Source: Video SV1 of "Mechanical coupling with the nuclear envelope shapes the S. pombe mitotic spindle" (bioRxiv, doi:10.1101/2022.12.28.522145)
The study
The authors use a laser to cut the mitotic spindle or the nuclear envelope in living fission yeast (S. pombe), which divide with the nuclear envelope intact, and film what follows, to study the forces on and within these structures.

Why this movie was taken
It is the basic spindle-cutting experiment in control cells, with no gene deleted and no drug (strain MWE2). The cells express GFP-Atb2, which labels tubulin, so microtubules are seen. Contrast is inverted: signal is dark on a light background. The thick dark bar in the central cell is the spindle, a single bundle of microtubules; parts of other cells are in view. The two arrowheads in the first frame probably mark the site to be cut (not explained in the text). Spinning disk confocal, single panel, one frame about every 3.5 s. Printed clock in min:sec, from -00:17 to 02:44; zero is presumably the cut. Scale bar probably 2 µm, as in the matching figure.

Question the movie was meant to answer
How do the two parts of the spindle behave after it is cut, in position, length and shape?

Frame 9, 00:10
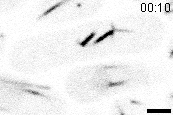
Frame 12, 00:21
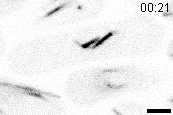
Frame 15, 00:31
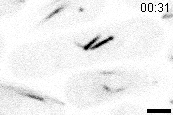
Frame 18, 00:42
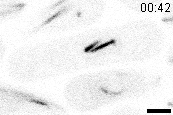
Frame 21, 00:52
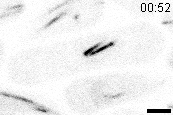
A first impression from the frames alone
The severed halves scissor back and forth: their relative angle reverses at least once before they join. Seen (angles estimated by eye, about ±4°): at 00:10 the shorter half is steeper than the longer one (about 46° against 32° from horizontal). By 00:21 the order is reversed (about 28° against 38°). By 00:31 it has flipped back (about 41° against 25°), and the V then closes to about 9° by 00:42 and to zero by 01:03. Between 00:21 and 00:31 the two rods turn by similar amounts, roughly 13°, in opposite directions. Known: at this scale motion is overdamped, so a passive relaxing rod should not swing past alignment and return. Inference: an active or stored torque acts at the contact or at the spindle pole bodies. It could be motors walking on the crossed bundles, an elastic pole anchor, or release of a strained contact near 00:24. The notes describe pivoting but not this sign reversal.

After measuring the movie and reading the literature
Cut spindle halves rock before they rejoin
In the one cut control yeast spindle filmed here, the two halves really do tilt one way and then the other before joining side by side; the size of the motion is within the random rocking already measured for microtubule bundles hinged at the spindle poles, but one cell cannot show whether motors also help to turn them.

Not tested, and needed for any claim about cause: more control cuts, 3D or faster imaging, and cells lacking motors or energy. This is one cell, and none of the four other movies is a comparable cut.

What is seen. After the cut each half stays attached at its pole and the poles are drawn together. In this cell the halves do not simply fold into line. The left half is steeper by 11 degrees at 00:10, shallower by 9 at 00:21 and steeper by 15 at 00:35, with fit errors near 1 degree. An independent cross-section method shows the same two sign changes, and synthetic rods of known angle are recovered. The rods do not cross; they pass through parallel lying side by side.

What is inferred. The first reader argued that a passive rod should not swing past alignment, so an active or stored torque must act. That does not follow: a rod this small is rocked by heat. The apparent angular diffusion is 3.4 degrees squared per second for the shorter half and 1.0 for the longer. Winters et al. measured 4.5 for bundles of about 1.5 um hinged at the same poles and attribute it to thermal motion; their length law gives 2.4 and 1.2 here. Random walks with these published constants reach the observed two-way swing in 11-48% of runs.

Some measurements go against pure rocking. Two sign changes of at least 9 degrees occur in only 1-14% of runs, and opposite turning of both halves by 12 degrees within four steps in 1.3-16%. These patterns were picked after seeing them, but the tests that found no directed motion are also weak: an alternating drift of 1 degree per second would be noticed in only 8-16% of such series. I therefore put thermal pivoting at 60% as the main cause. The chief rival is a change of contact: the left tip first nears the right rod, then the right tip lies near the left pole as collapse stalls, and motors at contacts are known to turn bundles. A small out-of-plane swing also remains possible.

The paper does not discuss angles in control cuts. Its Figure 1B is evidently this cell turned by 180 degrees, and the 0:21 and 0:35 panels show one reversal. Supplementary Figure 3 tracks the tips and poles of this video but plots only lengths. What is left as new is small: known pole pivoting, seen in one laser-cut spindle.

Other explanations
(1) Change of contact during side-by-side sliding, with motors or crosslinkers turning the pair: about 25% as main cause. For: the opposite turning of both halves is unusual for independent rocking (1.3-16%); the left tip nears the right rod first (0.67 to 0.28 um, 00:14-00:24), then, as collapse stalls at about 2.5 um pole separation, the right tip lies 0.3-0.4 um from the left rod, in its pole-side quarter, while the left tip swings out. Minus-end-directed motors at a contact are known to rotate such bundles. Against: contact itself is not resolved, and the left half already swings at 00:10 when overlap is only 0.29 um. (2) Out-of-plane precession seen in projection, about 8%. For: apparently a single plane; fitted left-tip intensity falls from 190 to 70 (00:14-00:21). Against: projected length does not shorten and half-width stays near 1.6-2.2 px; dimming outlasts the reversal. A small cone angle is not excluded. (3) Stored elastic torque or elastic pole anchor, about 4%: untested; published bundles behave as freely jointed at the pole. (4) Measurement artefact, about 2%: checks agree, a check controls pass. (5) Rotation of the whole cell or nucleus, about 1%: cancels in the relative angle.

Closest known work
Nearest opened: PMC6533735 (Winters 2019, passages read): fission yeast bundles of about 1.5 um hinged at pole bodies rotate randomly (4.5 deg^2/s, stated to be thermal and not to need ATP), then on contact are turned into antiparallel alignment by minus-end-directed motors. Same: organism, tubulin label, hinge geometry, antiparallel end point. Different: spindle reassembly rather than laser cutting, contacts at oblique angles, and the angle reported as rising towards 180 degrees; no reversal in the passages read. Also opened: PMC4863148 (Cojoc 2016, passages): linear angular MSD, diffusion falling with length, microtubules freely jointed to the pole, in meiosis I. Seen in search only: PMC4127178, PMC3983083. The group's earlier motor-driven collapse paper (ref 13) was not found and not checked. Left as new: only that the two halves of a cut spindle show this rocking, in one cell.

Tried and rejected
Fitting artefact: rejected. A first ridge-slope summary in a check mixed the two branches and disagreed with the fit at several frames (e.g. frames 9-12); replaced by the overlap-only method of a check. Turning in opposite senses as a lasting feature: rejected (r = -0.12), though the 00:21-00:35 episode is unusual. Fig 1B as a second cell: rejected. Loss of projected length as a sign of out-of-plane swing: not seen, a weak test for small tilts. Test for directed motion by lag-1 correlation and variance ratio: nothing found, but power is low. Repeat in SV2-SV5: none comparable.

